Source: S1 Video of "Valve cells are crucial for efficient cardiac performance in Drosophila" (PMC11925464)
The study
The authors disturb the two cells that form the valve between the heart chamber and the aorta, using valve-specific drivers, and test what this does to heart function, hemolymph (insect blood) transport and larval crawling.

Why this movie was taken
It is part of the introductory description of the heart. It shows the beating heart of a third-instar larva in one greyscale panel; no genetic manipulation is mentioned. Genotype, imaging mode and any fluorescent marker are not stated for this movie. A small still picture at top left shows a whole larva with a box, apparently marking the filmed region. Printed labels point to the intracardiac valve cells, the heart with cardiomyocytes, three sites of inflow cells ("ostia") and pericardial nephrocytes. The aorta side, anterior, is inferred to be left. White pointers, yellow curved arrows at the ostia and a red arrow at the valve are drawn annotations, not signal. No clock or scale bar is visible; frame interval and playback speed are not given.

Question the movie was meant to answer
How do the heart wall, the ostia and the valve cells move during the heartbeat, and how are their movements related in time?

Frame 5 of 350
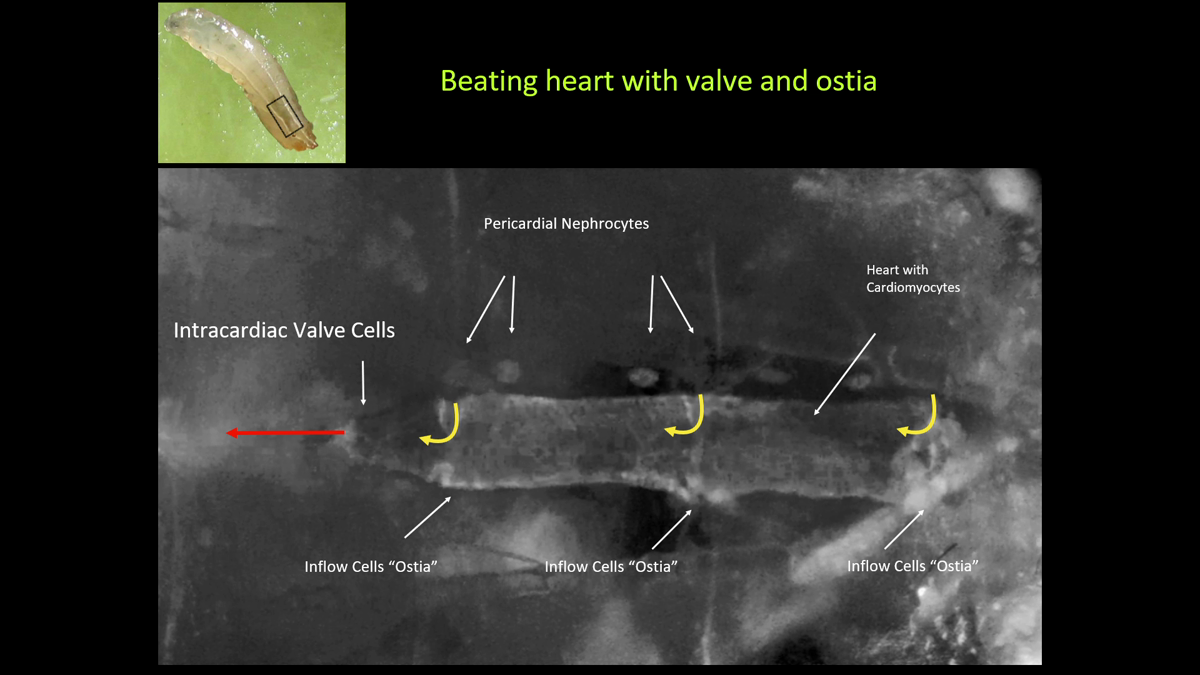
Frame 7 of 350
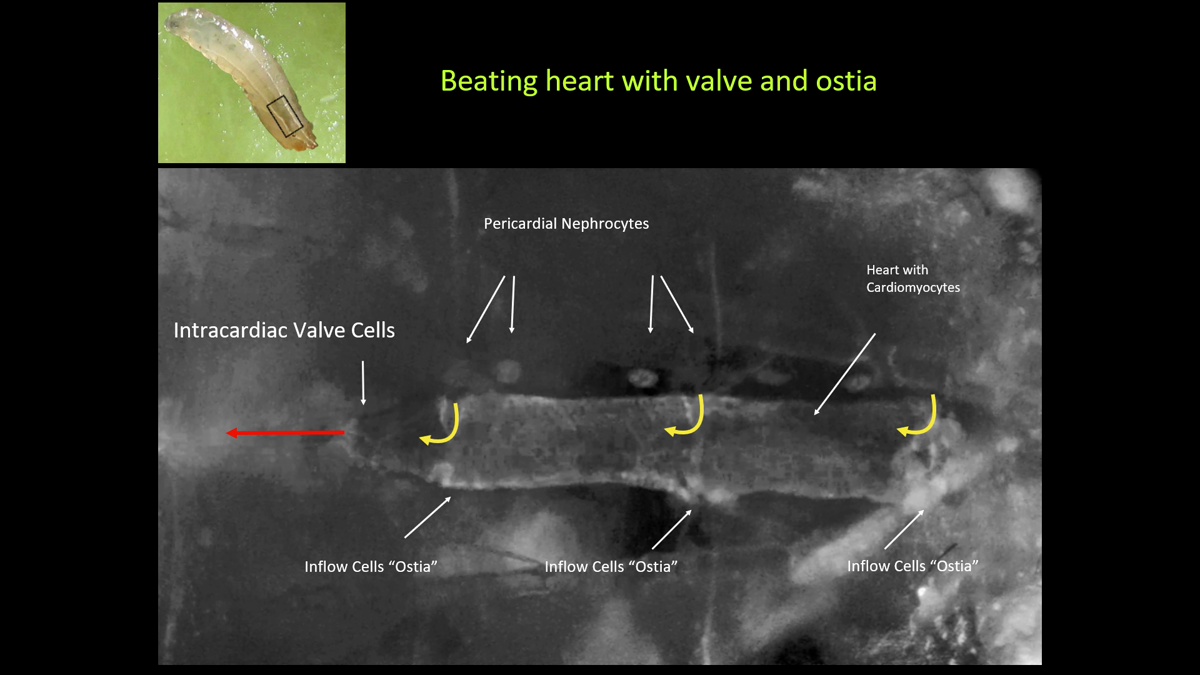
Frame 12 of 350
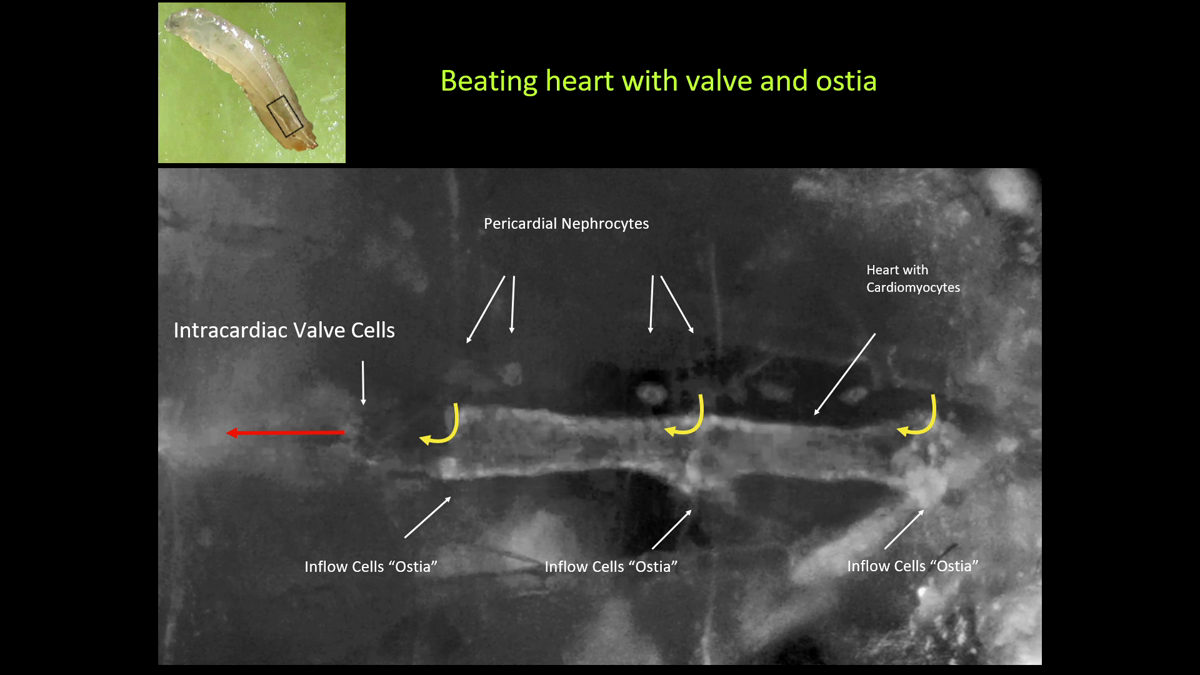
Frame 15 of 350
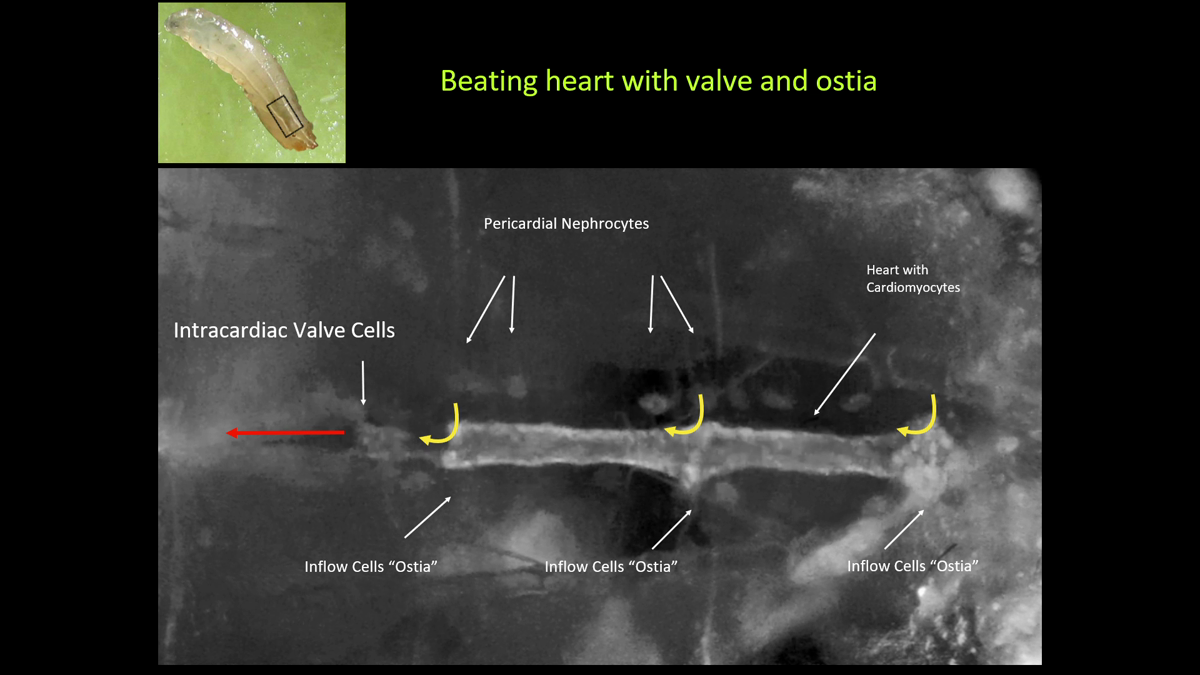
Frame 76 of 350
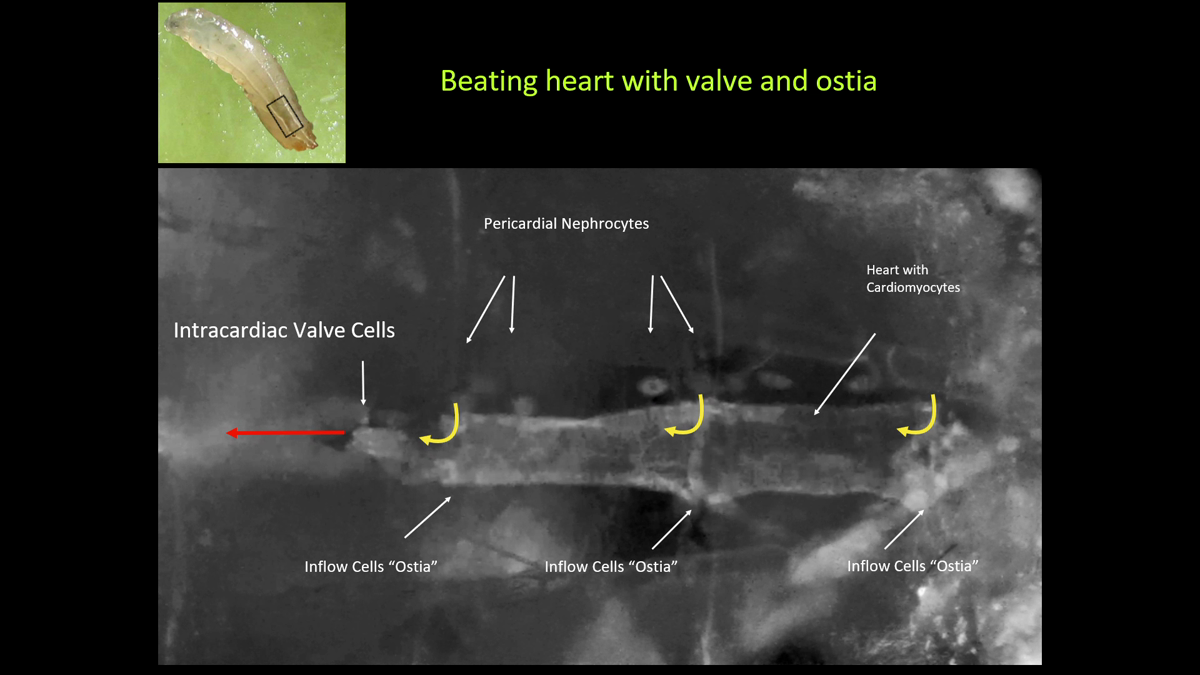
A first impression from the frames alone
The valve cells flatten at a fixed delay after the previous relaxation, while the heart is still wide, and stay joined until systole. Seen (close tracking in the notes): the compact plug thins to a rim or V about three frames after half-relaxation whatever the beat length, so its lead over the next squeeze stretches from about 3 to 9 frames in slow beats. The strips part only when the wall shortens fast. Established: other work describes rounded closed and flattened open valve cells with dense myofibrils. Inference: the cycle has three states, namely sealed plug, flattened but joined, and parted. Flattening seems tied to the last beat or to completed filling and does not look like early activation for the next beat. A valve primed before ejection could lower outflow resistance. Alternatives are passive flattening by filling pressure, or a regular beat-linked depth shift.

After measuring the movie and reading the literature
Fly heart valve thins before it opens
In one filmed fly larva, the heart valve closes as a thick plug and looks thinner but still joined while the heart is full, parting only as the next squeeze begins, in all 18 of the heartbeats (of 23) where this could be measured.

First, what failed: the claimed fixed delay is not established. Paced beats, volumetric imaging and a second larva are needed and unavailable; the only other movie shows no valve.

What is seen, in one larva and one plane: late in systole the valve tissue gathers posteriorly as a thick plug. As the heart refills, the plug moves toward the aorta and its rear face catches up with its front, leaving a joined V or, later in the movie, an upright rim. At the next squeeze the two limbs part.

Of 23 complete beats I scored 18; the first five were excluded after the fact because the valve lay in another plane. Thickness fell in 18 of 18, to 0.59 +/- 0.09 of its start. At the brightness half-time the chamber was at 94% or more of full width in 17 of 18. The midline bridge kept more than half its contrast at the last wide frame in 18 of 18, though only 0.56 and 0.61 in two, and broke one to three frames later as the wall shortened. Among all 23, one early beat did not thin and another hardly did.

Timing is ambiguous. Delay after half-relaxation is 3.8 +/- 1.0 or 4.3 +/- 1.2 frames by measure; lead is 1.5-7.5 frames. Pooled, the lead varies more. Inside the middle or late block, delay and lead vary equally. With filling width included, brightness favours a fixed delay, but thickness gives a slope of 1.0 +/- 0.3, as a fixed lead would. Diastole spans only 7.5-9.8 frames and duplicates limit precision to about one frame. Neither rule is shown or excluded.

Cause is untested. I infer that relaxation and filling stretch the closed cells anteriorly: front position and thickness move together (median r 0.83), but they belong to one object. Against this, bright mass fell in 23 of 23 beats and sharpness in 13 of 23, so a depth shift may contribute or be the main cause. Active valve muscle is possible; crisscross myofibrils are reported. Lower outflow resistance by priming is untested.

The source draws two states, round in diastole and elongated in systole, measures opening and shows axial movement. I found no thinning while closed in what I read. The nearest opened result is the cockroach valve that flips anteriorly before systole. What remains as new is thinning while joined, in this one larva; Lammers 2017 and Meyer 2022, unread, may already show it. This is a modest refinement of the two-state picture.

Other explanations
1. Beat-linked depth shift or focus change as main cause (about 25%). For: bright mass fell during diastole in 23 of 23 beats, mostly by 15-35% (higher values in late beats, where some samples fell after contraction began); the sharpness index fell in 13 of 23, rose in 7, equal in 3, by at most about 0.3 of about 2.2; the plane drifts over the movie. Against: in the 7 mid-movie beats where sharpness rose, and in others, the joined front stays visible while the rear clears. Needs 3D imaging; cannot be run.
2. Active valve-cell contraction or relaxation (about 12%): crisscross myofibrils are reported; no activation signal here.
3. Early activation at a fixed lead over the next beat (about 8%). Against: pooled lead runs 1.5-7.5 frames and lengthens with diastole (brightness slope 1.82, r 0.79). For: thickness delay rises 1.0 +/- 0.3 with duration once filling width is included. Not excluded.
4. Duplicate frames or compression: cannot make the recurring sequence, but blurs timing.

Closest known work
Nearest opened: PMC7603477 (cockroach Gromphadorhina, passages opened): after diastolic closure, a third stage in which the valve flips anteriorly before the next systole. Same: a separate anterior valve movement before systole. Differs: flap valves, no thinning-while-joined, no beat-length timing.
PMC11925464 (source, opened): same movie, closed-round/open-elongated cycle and axial movement; no thin-but-joined state found.
PMC13156796 (passages opened): spherical in diastole, flattened in systole, helped by pressure and crisscross myofibrils.
PMC5715677 (passages opened): anatomy; no timing in the passages read.
Left as new: thinning while still joined, in 18 of 18 scored beats of one larva. Lammers 2017 and Meyer 2022 were not found in the open search and not read; either may contain it.

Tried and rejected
Ostium-edge tracking failed (locked near x = 440, on or beside the drawn arrow). First tracking script ran out of memory. A fixed sample before contraction gave some late beats an apparently weak joint; frames there were already contracting, so the last fully wide frame was used. In most late beats the joint breaks before half-contraction, by up to 1.8 frames, though not before the wall starts to shorten. In beats 18-45 parting was unreliable or undefined. My earlier statements that fixed lead is rejected and that sharpness is unchanged are withdrawn: the thickness model with filling width, and the falls in 13 of 23 beats, speak against them. Delay versus filling width disagrees between measures (brightness r 0.74, thickness r 0.33), so filling control is not claimed.

